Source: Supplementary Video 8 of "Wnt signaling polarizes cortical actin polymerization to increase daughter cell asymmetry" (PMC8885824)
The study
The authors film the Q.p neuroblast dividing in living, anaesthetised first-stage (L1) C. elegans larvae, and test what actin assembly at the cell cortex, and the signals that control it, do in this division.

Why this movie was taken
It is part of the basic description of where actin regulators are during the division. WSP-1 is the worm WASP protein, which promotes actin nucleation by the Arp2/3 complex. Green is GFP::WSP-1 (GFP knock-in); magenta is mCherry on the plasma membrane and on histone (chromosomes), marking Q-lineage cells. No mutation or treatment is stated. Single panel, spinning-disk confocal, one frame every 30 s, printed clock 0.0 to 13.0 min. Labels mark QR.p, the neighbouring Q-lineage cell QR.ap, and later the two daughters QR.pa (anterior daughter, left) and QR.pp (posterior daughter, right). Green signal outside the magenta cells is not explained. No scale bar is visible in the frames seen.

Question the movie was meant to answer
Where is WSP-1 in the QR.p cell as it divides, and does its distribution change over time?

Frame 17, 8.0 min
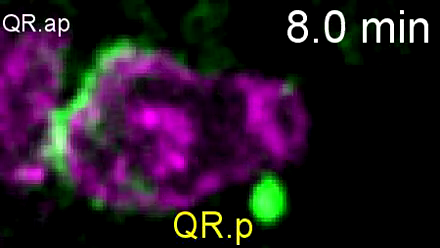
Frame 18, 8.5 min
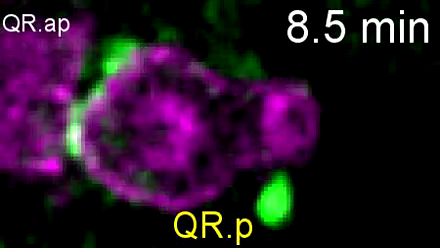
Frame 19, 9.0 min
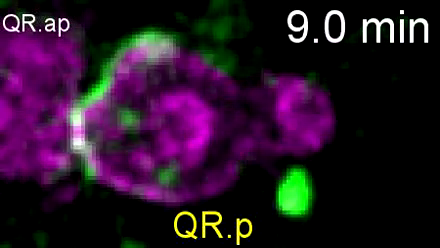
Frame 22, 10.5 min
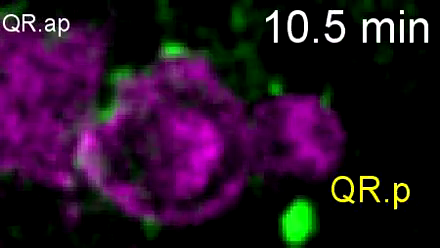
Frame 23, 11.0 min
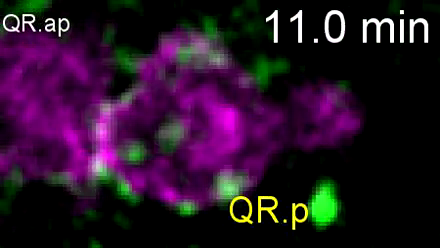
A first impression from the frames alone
Three WSP-1 bodies enlarge together while the anterior arc breaks up in late cytokinesis. Seen: at 9.0 min WSP-1 forms a thin anterior arc with two small inner foci. At 9.5 min both foci are larger and the arc has thickened near QR.ap. At 10.0 min the thick stretch has become a round bright body just inside the membrane, and the other two bodies are larger and brighter again. The growth spans three frames and is much more local than the change in surrounding tissue. Inference: cortical WSP-1 could be leaving the edge in large packets, such as endocytic or macropinocytic cups, actin-coated vesicles, or actin patches on the upper or lower cortex seen face-on. This would be a way to dismantle the arc as the cell exits mitosis. WSP-family proteins are known to act in endocytosis, but nothing here identifies the bodies. A focal drift toward a cortex carrying patches is the main alternative.

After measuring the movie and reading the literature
Actin-regulator spots brighten, drop out and return
In one dividing worm nerve precursor, spots of the actin regulator WSP-1 brighten over one minute inside the larger daughter; the two isolated ones drop out in the next frame and return half a minute later, so the apparent growth may largely be a shift in what the microscope was focused on, which could not be tested directly.

The deciding test, a z-stack of the same cell, does not exist, so the cause below is inference; everything counted comes from one cell in the only WSP-1 movie.

WSP-1 promotes Arp2/3 actin assembly and forms an arc at the front of QR.p as it divides. The first reader saw three WSP-1 bodies grow together from 9.0 to 10.0 min while the arc broke up, and suggested the cortex shed WSP-1 in packets.

The bodies are there. Two are isolated, in the anterior cytoplasm and on the lower flank; the third is part of the arc until frame 21. Over frames 19-21 the central peak goes 145, 205, 198 and the flank peak 127, 144, 255, clipped. They do not grow in step.

Nor do they begin here. The flank spot is detected in 11 of 12 frames from 7.5 to 13.0 min and a central one in 9 of 12; similar foci exist before metaphase. Both did dim at 8.5 min before rising. The arc mean is 145, 138, 151 over the window, although its longest unbroken stretch shortens from 122 to 84 and then 98 degrees; the large loss comes at frame 22.

In frame 22 the two isolated spots are missing and the front one is dim. In frame 23 they are back, at 2 and 10 px from their earlier places, within a registration error of perhaps 16 px. The WSP-1 shoulder and outside tissue fall and recover too, and the magenta cytoplasm darkens while the nucleus does not. A moved focal plane over existing patches explains this best, at about 60%.

Several measurements do not help that reading. Flank and shoulder are not significantly correlated; no site correlates significantly with outside tissue or magenta cytoplasm; the centre rises from 9.0 to 9.5 min with flat surroundings; membrane marker at the flank body is raised in frame 21 but low in frame 20. Real recruitment to lasting sites therefore stays at about 20%, and shedding from the cortex at 12%.

None of the five other movies shows the growth, but none carries WSP-1. ARX-2 bodies and WVE-1 patches show that such foci are ordinary here.

The paper describes only the arc. Fig. S2d appears to show this cell, with unmarked foci at '3' and the dim frame 22 at '5'. The nearest paper opened ties WSP-1 to endocytosis in worm oocytes. What remains is an undescribed set of WSP-1 foci in one cell, with an apparent growth that is probably mostly due to sampling.

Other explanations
1. Real, reversible local WSP-1 recruitment to lasting sites, about 20%. For: the 18-20 rise with flat surroundings; weak correlation with tissue. Against: joint loss at frame 22 with shoulder and tissue. Test needed: z-stack total intensity (not possible here).
2. WSP-1 leaving the cortex in packets (endocytic or macropinocytic cups, coated vesicles), about 12%. For: inward bulge at the arc in frame 21; longest arc run shortens 122 to 84 degrees from 19 to 20; WSP-1 acts in oocyte endocytosis. Against: arc mean does not fall over 19-21; flank and centre spots precede the window; no body was followed inward from the edge. Test needed: detachment tracking and an endocytic marker (absent).
3. Exposure or per-frame contrast change as the main cause, about 6%. For: global green mean 17.8, 23.1, 11.7, 14.6 in frames 20-23; blob area drops 1341 to 1049 px. Against: magenta changes distribution as well; blob stays saturated; arc and bodies change unequally. Not excluded without raw data.
4. Granules in an overlying cell, about 2%. For: bright granules overlie the WVE-1 cell. Against: the spots broadly move with the cell. Weakly tested.

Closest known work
Nearest opened: PMC2744924 (passages): loss of TOCA proteins, WSP-1 or WVE-1 reduces clathrin endocytosis in C. elegans oocytes. Same protein and the proposed function; differs in cell type, no division, no timing. 
PMC5612239 (passages): ARX-2 puncta associate and move with EFF-1 puncta, and WASP-Arp2/3 affects EFF-1 vesicles in worm epidermis; same pathway on moving bodies, different tissue. 
PMC10331462 (passages): SCAR puncta at the apical cortex of dividing fly neuroblasts, most lost at anaphase; same general kind, different regulator, organism and stage. It cites Trylinski and Schweisguth 2019 (not opened; title only: WASp activation of Arp2/3 essential for endocytosis of Delta only during cytokinesis). 
PMC8885824 (source, opened): the arc, not the bodies. 
PMC6524966 (abstract only): Par foci grow into patches in fly neuroblasts. 
Left as new: only that discrete WSP-1 foci exist inside or on one QR.p anterior daughter in this movie; their growth and cause are not established.

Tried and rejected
Repeated or spliced frames: none seen; clock runs on. Re-cropping between frames: handled by magenta registration, but it is rough (r 0.77-0.89 in frames 20, 22, 23) and body offsets reach the search limit in 19 and 20. Bleaching: rejected, since spots return in 23 and 27. Transfer of signal from arc to bodies: arc mean does not fall in 19-21, though clipping hides part of both. Detector control: the same detector finds visible ARX-2 bodies and early WSP-1 foci, so missing centre and flank spots in frame 22 count. Uniform brightness as full explanation: not supported, tissue correlation is weak. Not run: z-stack, raw intensity, marker co-localisation, a second WSP-1 cell; none is available.

